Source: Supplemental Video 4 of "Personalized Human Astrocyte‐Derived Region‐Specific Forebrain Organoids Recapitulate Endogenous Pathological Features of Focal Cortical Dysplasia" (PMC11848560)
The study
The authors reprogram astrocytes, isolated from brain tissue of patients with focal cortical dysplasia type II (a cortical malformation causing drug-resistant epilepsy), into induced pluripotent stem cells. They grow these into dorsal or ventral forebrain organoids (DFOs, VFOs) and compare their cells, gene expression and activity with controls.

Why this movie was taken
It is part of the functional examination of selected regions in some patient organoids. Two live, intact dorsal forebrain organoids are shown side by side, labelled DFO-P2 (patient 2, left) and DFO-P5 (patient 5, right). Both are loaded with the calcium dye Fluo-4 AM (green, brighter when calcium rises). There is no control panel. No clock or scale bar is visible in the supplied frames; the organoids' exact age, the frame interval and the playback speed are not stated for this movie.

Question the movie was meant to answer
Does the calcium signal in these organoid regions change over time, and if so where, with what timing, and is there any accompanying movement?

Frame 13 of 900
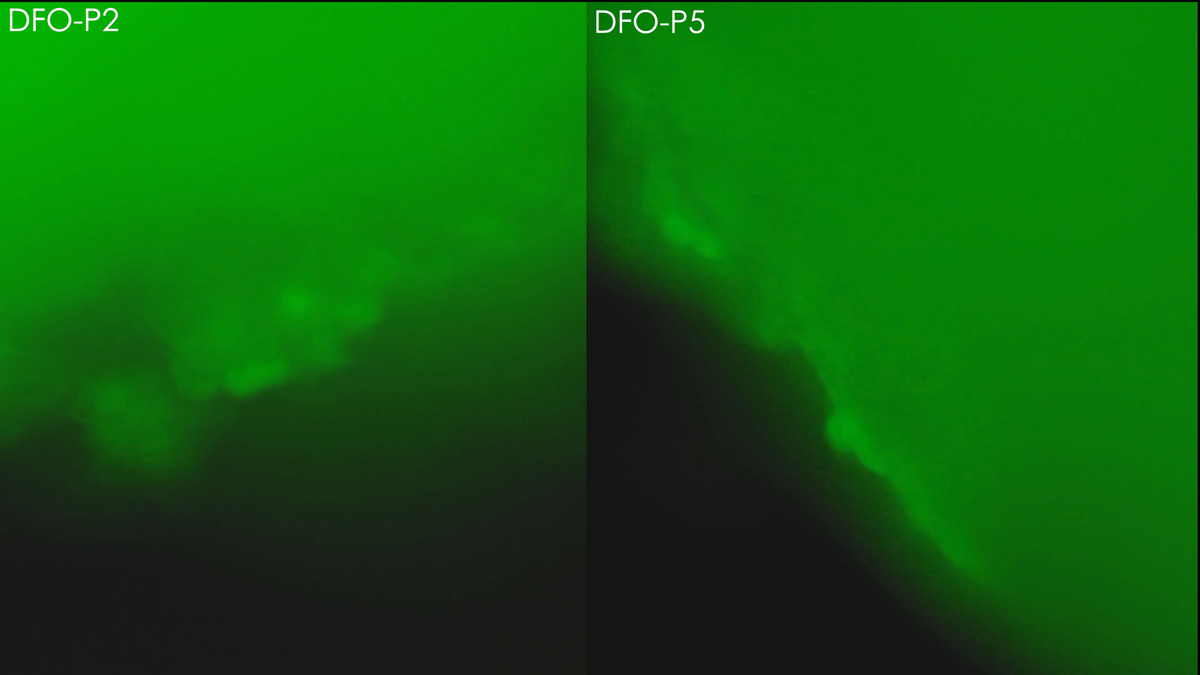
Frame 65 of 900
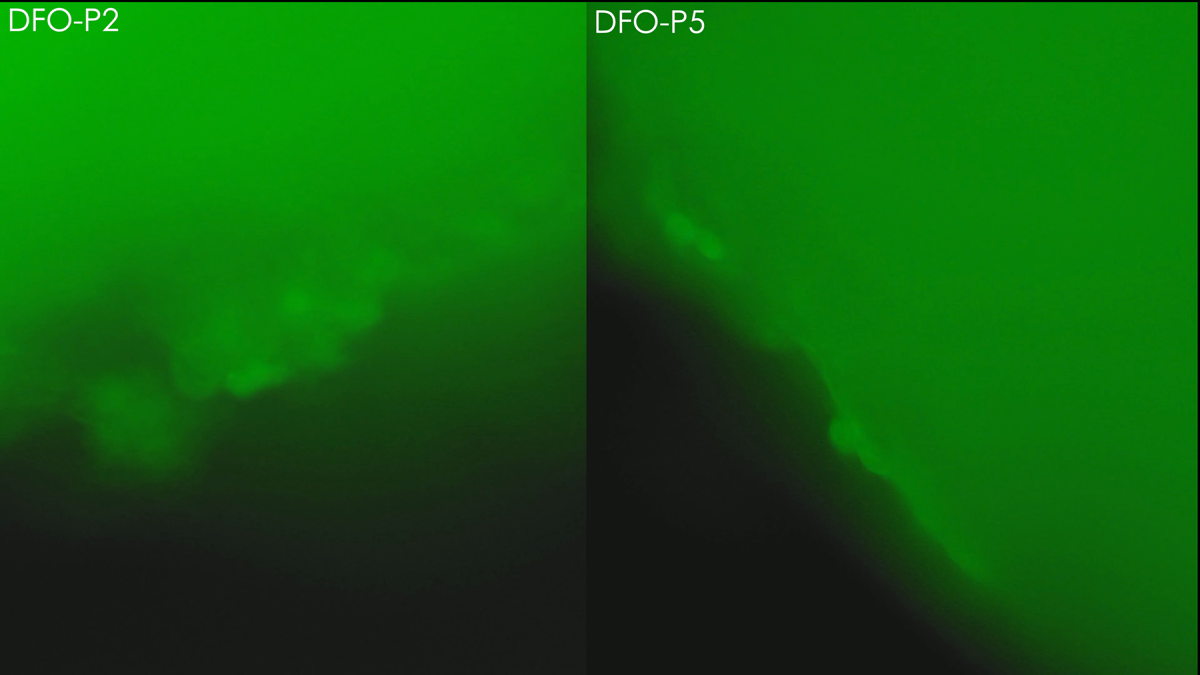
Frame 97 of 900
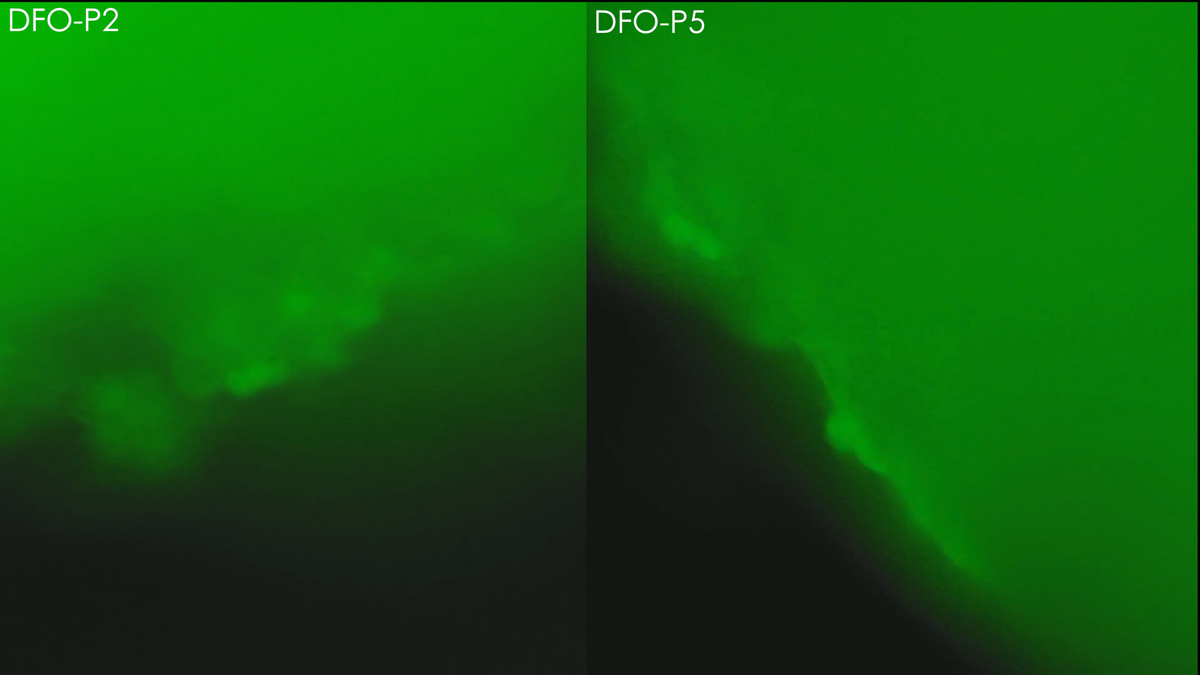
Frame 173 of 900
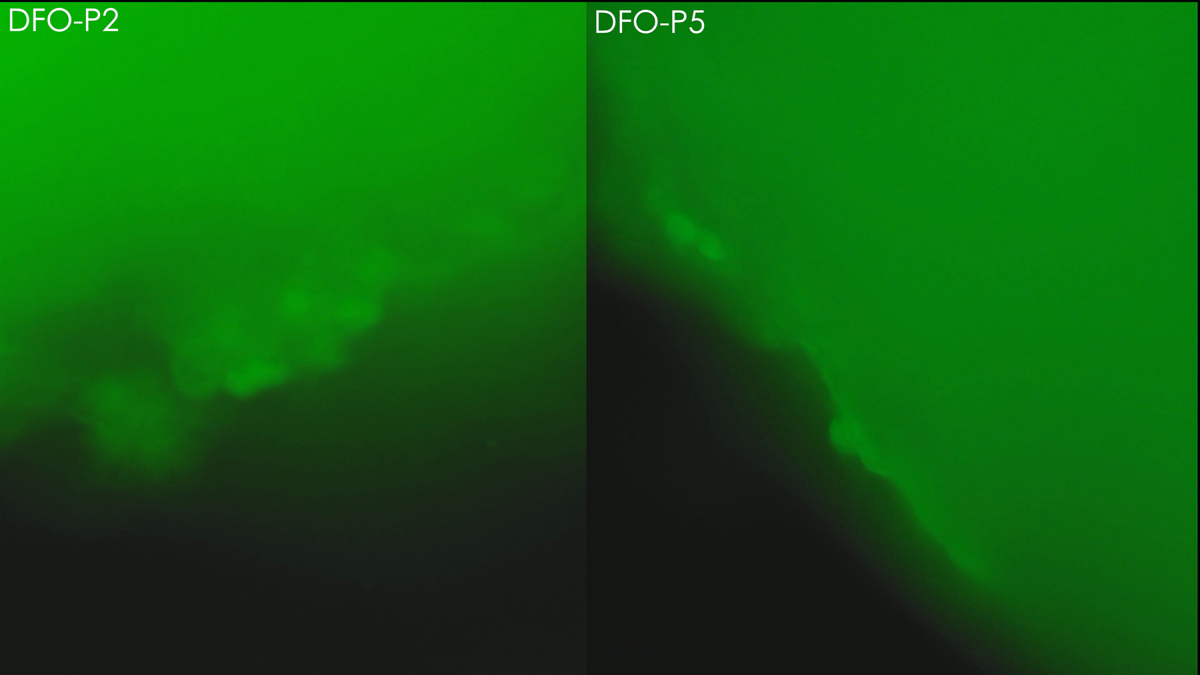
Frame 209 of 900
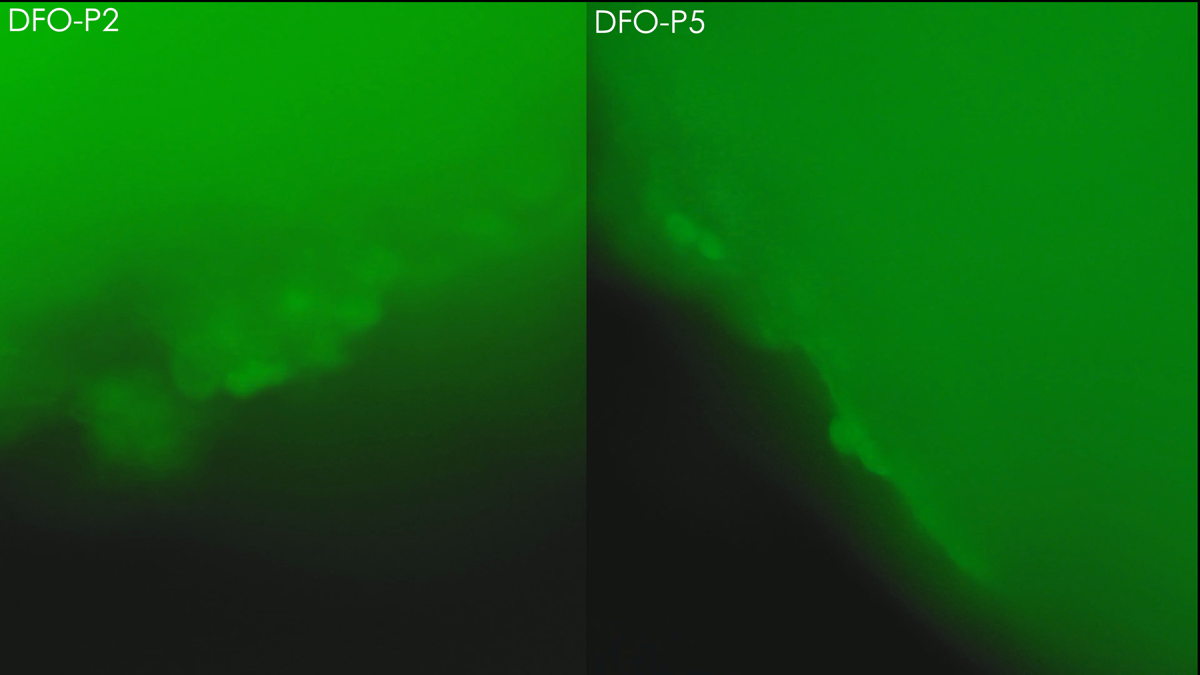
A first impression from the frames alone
The end lobe's solo rises follow the last shared burst by a near-fixed delay, and P2's short and long gaps differ by about that same delay. Seen, using event times in the notes: after bursts at 36, 79, 122, 174, 295, 374, 426, 503 and 549, the end lobe brightens alone near 69, 109, 149, 205, 329, 407, 458, 541 and 577. The delays are about 33, 30, 27, 31, 34, 33, 32, 38 and 28 frames, whether the next burst comes soon or late. A further solo rise, at about 761, is some 65 frames after the 696 burst, roughly two such delays. P2's short gaps (43-52, mean about 47) and long gaps (74-87, mean about 79) differ by about 32 frames, and one gap of 60 fits neither group. Inference: the end lobe may be a local pacemaker reset by each burst. A burst follows roughly 10-15 frames after its first successful attempt or after its second. This fits the gaps better than the summary's idea of a 43-frame pacemaker that skips a beat, which predicts long gaps near 86. The times are read by eye, and only some solo rises were logged.

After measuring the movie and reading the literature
One heart-like lobe re-brightens after each beat
In one patient-derived brain organoid with a patch of beating heart-like tissue, a single lobe at the patch's edge shows a smaller calcium rise of its own after 13 of 14 shared beats, peaking about one second later in 11 of them, but this rise does not predict when the next beat will come.

The model that the first reader proposed, a local pacemaker whose first or second attempt launches each beat, fails its main test. A second end-lobe rise near 64 frames appears in 1 of 6 long gaps in the strict window and in 2 of 6 in a wider search. The same trace shows the first rise in 6 of 6, so the measurement can see such events. The last separate peak comes 10-15 frames before the next beat in only 5 of 14 gaps, and first-rise height does not predict gap length. Tests of cause need voltage, drugs or silencing and cannot be run on this movie.

The observation beneath it is sound. The beating patch at the DFO-P2 edge is, according to the paper, cardiomyocyte-like, so the bursts are heartbeats. Fifteen shared beats fall at the times read by eye, with short gaps (mean 46.8 frames), long gaps (79.1) and one of 60. After 13 of 14 beats the rounded end lobe brightens again while other lobes keep falling or stay nearly flat: the same rise occurs after 0 of 14 beats in five other lobes and the blurred neighbour, and 1 of 14 in lobe 4. The adjoining lobe 3 rises faintly. Maps show a filled disc. A display step at frames 277-301 is not the cause.

The rise peaks 25-35 frames after the beat in 11 of 14 gaps; one peak is late and two gaps have no separate peak (mean 31.9, SD 4.8, n=12). The tighter SD of 2.6 comes from ten hand-kept peaks. Locking to the previous beat exceeds every circular shift, also after removing the foot before the next beat. Fig 5E puts the delay near 1 s.

The gap groups differ by 32.3 frames (28.3-36.6), close to the delay, but the events that should link them are mostly absent. The lobe has an early foot at 6 of 14 beats, yet does not lead at half-maximum; the sampling cannot decide origin.

The simplest account, inferred, is local calcium release after store and channel recovery. Clustered post-beat latencies are known in drug-treated rat muscle, PMC6062622, and beat-timed local release in sinoatrial cells, PMC3695077. What remains new is an undrugged case in one lobe of one organoid.

The paper plots an averaged 8 s trace ending before the first long gap; its humps are not discussed in the passages read. Figures 4 and 6 do not show it; Figs S9A,B were unavailable. Video 3 has no lone lobe motion, and P5 no fixed-delay rises.

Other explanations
1) Reset local pacemaker whose first or second attempt launches each beat (first reader). For: locking to the previous beat; gap groups differ by 32.3 frames (28.3-36.6), near the delay; an early end-lobe foot at 6 of 14 beats (35, 174, 295, 549, 770, 818). Against: clear second rise in only 1-2 of 6 long gaps; last separate peak 10-15 frames before the beat in only 5 of 14; first-rise height unrelated to gap; no lead at half-maximum. About 0.10 for the full model.
2) Beat timing set elsewhere, with missed or delayed beats; the solo rise is a bystander. For: slow feet in other lobes before several beats; P5 itself moves from 26-36 to 56-58 frames. Against exact doubling in P2: long mean 79.1, not 93.7. Not exclusive of the best explanation. About 0.5 for gap length, unresolved.
3) Blocked re-entry or electrotonic echo: unlikely for a slow rise at 1 s, but no voltage test; about 0.08.
4) Motion, focus or display artefact: filled disc, flat neighbour, identified display step; about 0.03.
5) Oscillator not locked to beats: rejected by circular shift, also with the pre-beat foot removed; about 0.02.

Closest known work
PMC6062622 (opened): nearest. In rat trabeculae given isoproterenol and caffeine, spontaneous calcium waves and aftercontractions follow stimulated beats at clustered latencies (aftercontractions 310, 578, 702 ms); waves are smaller and occur in some cells only; explained by release-channel recovery. Same: fixed post-beat latency, local smaller events. Differs: drugs, pacing, adult rat muscle. Left as new: an undrugged case in one lobe of ectopic heart-like tissue in a human brain organoid, at about 1 s.
PMC3695077 (opened): rabbit sinoatrial cells; delay from a beat to local release closely predicts cycle length. Same: timed from last beat. Differs: subcellular and predictive; here not predictive.
PMC9780451 (opened): model and review of non-firing sinoatrial cells giving subthreshold calcium signals in firing tissue. Differs: model and different tissue.
PMC5612473 (not opened, abstract): guinea-pig sinoatrial local releases.
PMC8178324 (not opened, abstract): beat-interval synchronisation in cardiomyocyte clusters.

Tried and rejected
Second rise near 64 frames: 1 of 6 strict, 2 of 6 wide. Burst 10-15 frames after the last separate peak: 5 of 14. First-rise height or delay as predictor of gap: none. Burst origin by onset order: lags below the 2-frame sampling. Motion, focus or brightness artefact. Unlocked oscillator. Fixed-delay solo rises in P5: none found. Lone lobe motion in Video 3: none seen. The flicker in a small ROI at (275,368) in a check lies beside moving edges and was not interpreted.

